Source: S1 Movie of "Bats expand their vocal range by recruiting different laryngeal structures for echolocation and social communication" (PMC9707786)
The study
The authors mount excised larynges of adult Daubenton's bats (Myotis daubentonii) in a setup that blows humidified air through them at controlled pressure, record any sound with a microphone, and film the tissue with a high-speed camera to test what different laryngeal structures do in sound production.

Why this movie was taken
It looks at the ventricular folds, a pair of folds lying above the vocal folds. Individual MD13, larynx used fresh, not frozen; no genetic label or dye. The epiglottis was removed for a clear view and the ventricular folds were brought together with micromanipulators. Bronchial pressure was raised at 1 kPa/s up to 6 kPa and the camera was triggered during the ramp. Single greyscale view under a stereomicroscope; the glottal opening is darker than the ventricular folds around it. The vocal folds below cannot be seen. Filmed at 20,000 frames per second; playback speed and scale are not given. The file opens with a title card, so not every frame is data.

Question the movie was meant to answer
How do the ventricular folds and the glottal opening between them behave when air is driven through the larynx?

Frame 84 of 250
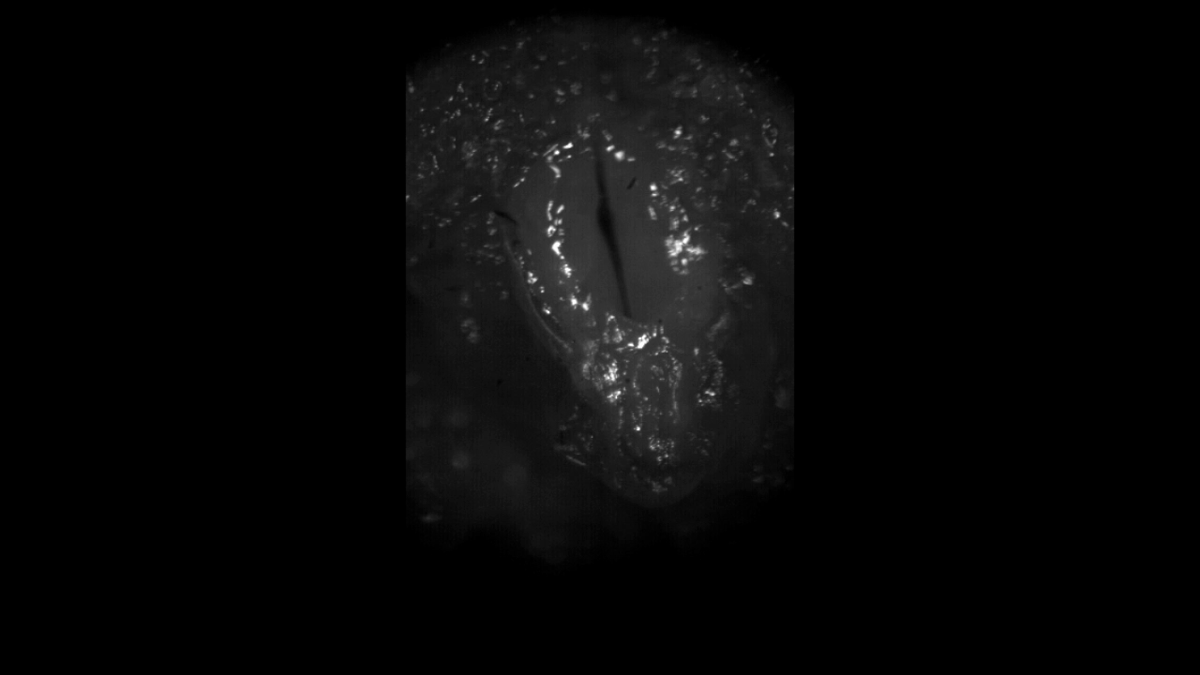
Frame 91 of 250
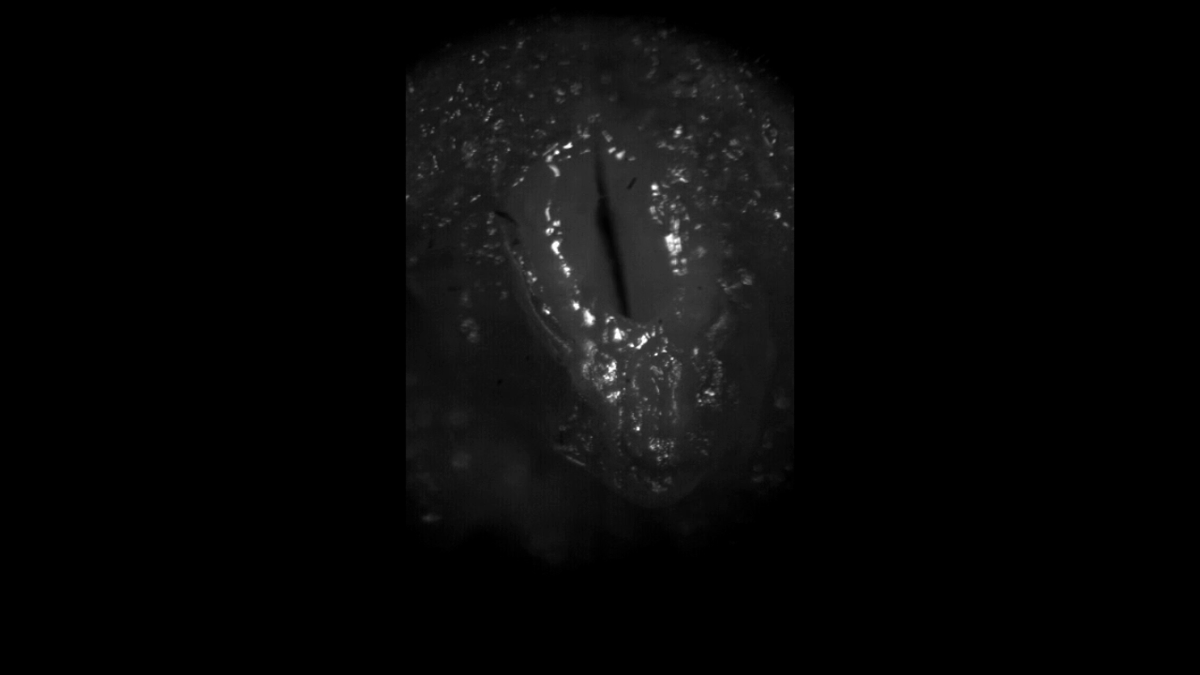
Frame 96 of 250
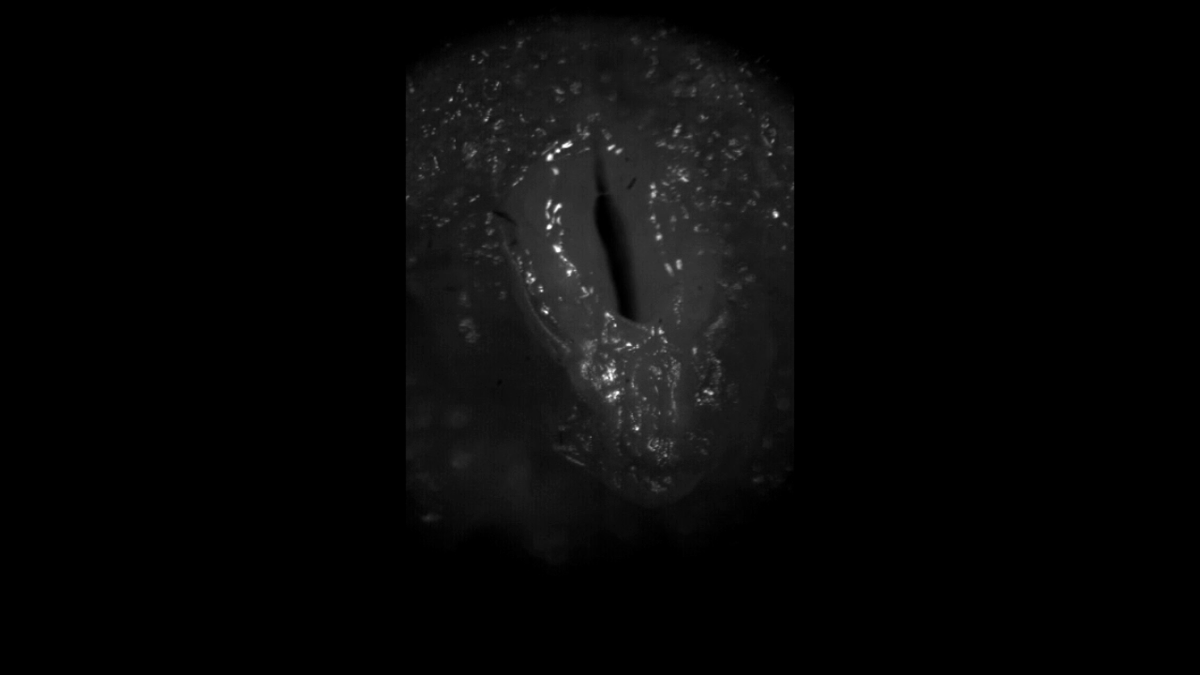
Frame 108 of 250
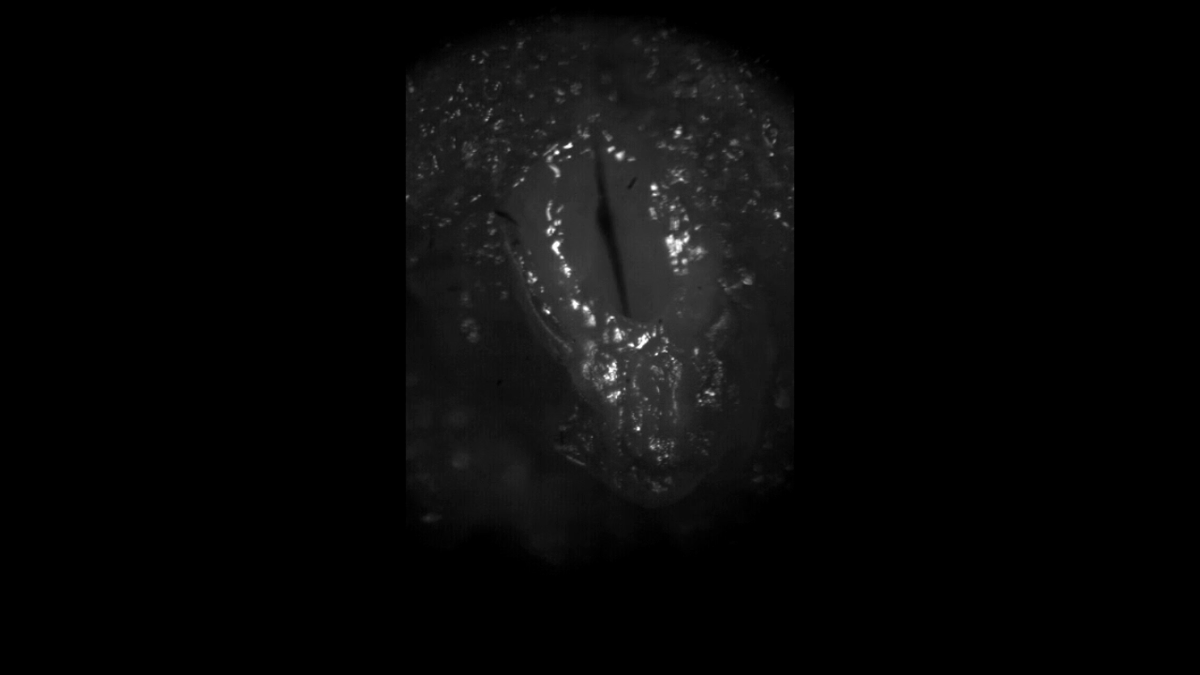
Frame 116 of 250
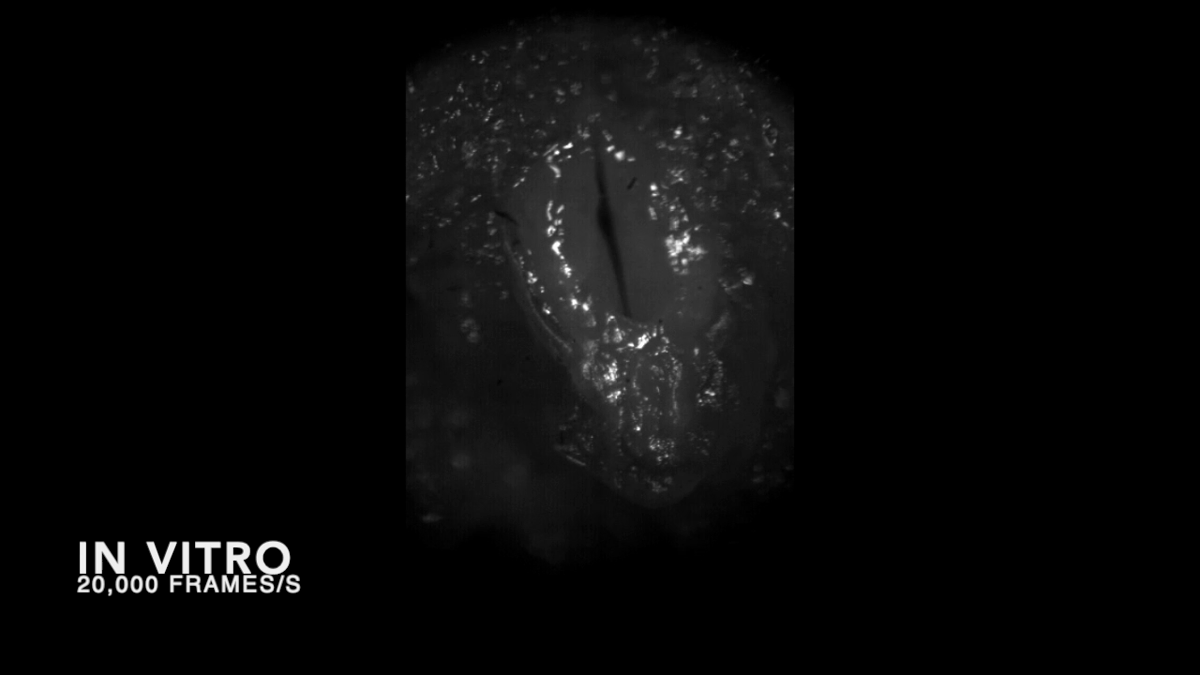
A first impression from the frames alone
Passive ventricular folds sustain a steady vibration near 2.1 kHz, far below the echolocation band. Frames: the opening alternates between a broad gap and a thin slit for about 21 cycles, and the kymograph bands are evenly spaced with no visible growth or decay. Allowing for the omitted recorded frames inferred earlier, a cycle takes about 0.48 ms. Established: an excised larynx has no active muscle cycle, and in mammals generally ventricular folds often play little part in ordinary voicing. Inference: the folds act as a second, slow airflow-driven oscillator in the same larynx as the fast vocal membranes, which could give the animal a separate low-frequency voice for social calls. The summary puts the vocal membranes of this individual at about 24-25 kHz in a companion recording, roughly twelve times faster.

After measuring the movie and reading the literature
Bat's ventricular folds vibrate steadily near 2.1 kHz
In one excised bat larynx, blown air makes the upper (ventricular) folds open and shut about 2,100 times a second, some twelve times slower than the vocal membranes of the same animal, and the source paper already reports this and links it to low-pitched aggressive calls.

What could not be tested comes first. I had no sound to analyse, nobody damped or removed the ventricular folds during vibration, and the vocal folds and membranes below are out of sight. So these movies cannot show that the folds are a separate oscillator or a separate voice.

What is seen is one larynx with no working muscle, over 20.9 cycles. The dark gap between the ventricular folds widens and narrows very regularly. The movie skips one recorded frame in six: the picture jumps after every fifth frame, and one missing frame there fits better than any other spacing or phase tried. At the labelled 20,000 frames per second the rate is 2,096 Hz, the same in each third to about 1 Hz. With lamp flicker corrected, amplitude is constant to about 1% in 10 of 10 windows. The gap narrows strongly but never closes along its whole length. Steadiness is expected, since pressure barely changes in 10 ms (inference).

The contrast also holds in the one companion movie. In the same animal, after the ventricular folds were cut away, the vocal membranes run at 25.4 falling to 24.3 kHz, about twelve times faster, without a slow component. It cannot replicate the ventricular result.

The likeliest cause is self-sustained vibration driven by airflow. The paper supplies what the movie lacks: this animal's point in Fig 2f lies near 2.1 kHz for vibration and for sound, vibration was induced in 4 larynges and filmed in 3, and agonistic calls from 3 live bats span 1.4-5.5 kHz against 1.13-5.5 kHz for the folds. The last is a match of ranges, not a demonstration in calling bats. Coupling with hidden structures remains open; the authors say they cannot be conclusive, and upper folds lower pitch by coupling in a lemur-inspired model.

The finding is fully in the source paper: abstract, Results, Fig 2b, c and f, and Fig 4b. All four figures and three tables were opened. The Fig 2b caption gives 25,000 frames per second, but Methods and the plotted time bins favour 20,000. Fig 2f puts MD13's membranes at about 19-20.5 kHz, below the 24.3-25.4 kHz in S2 Movie; I cannot resolve this.

The nearest other paper opened, on lemurs (PMC10864409), leaves nothing new for this finding. One leftover, a departure of 33-52 degrees from mirror motion at 5 of 6 rows, could come from the viewing angle or the manipulators. Interest is low.

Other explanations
1. Coupling with the hidden vocal folds or membranes. For: the paper says ventricular folds lower pitch by coupling in tigers, pigs and human singing, and that it 'cannot be conclusive'. Against: exposed vocal folds never vibrated, and of 5 larynges given both ramps only 1 showed membrane onset on a slow ramp. Untested here; about 45% for some coupling.
2. Passive shaking by an upstream jet or a resonance of the air supply. For: no damping test; closure is incomplete and the waveform almost sinusoidal (second harmonic 39 of 914 px). Against: constant large amplitude, onset thresholds of 3.2-5.4 kPa in 4 larynges, and different rates between individuals. About 5%.
3. Aliasing or wrong time base. For: the Fig 2b caption says 25,000 fps, which would give 2.6 kHz. Against: Fig 2f sound (digitised at 250 kHz) and Fig 2c time bins of about 0.05 ms agree with 20,000 fps (by eye). About 2%.
4. Lamp flicker. About 300 Hz, and removing it improves the fit. Under 1%.

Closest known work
PMC9707786 (source, opened in full): same movie, animal, rate and reading; nothing is left as new in the finding. Next nearest, PMC10864409 (lemur twin folds, passages opened): silicone models in which an upper fold pair vibrates together with the vocal folds and lowers pitch; cites ventricular fold vibration in macaques, pigs, elephants and bats (the bat citation is the source paper). It differs in being coupled, modelled and in another group. PMC11966152 (biphonation review, passages opened): no passage on ventricular folds was returned. PMC12188125 and PMC11966155 (monkey vocal membranes): abstracts in search only, not opened.

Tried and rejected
Uniform frame spacing (2,515 Hz, R2 0.961), other gap lengths and phases: worse. Treating every large jump as a gap, lamp flicker included: worse (0.950). Period doubling: none. Flicker as cause: rejected. A 1.5-3 kHz component in S2 Movie: none. Failed run: a check, out of memory. My first S2 frame-label formula was slightly wrong and lowered the fit (R2 0.62-0.77); corrected from visible labels. In my first draft the edge offset was given as 30-45 degrees and the front-rear difference as 25; the recheck gives 33-52 and up to 35. Six searches showed no independent bat report; that is not proof of absence.

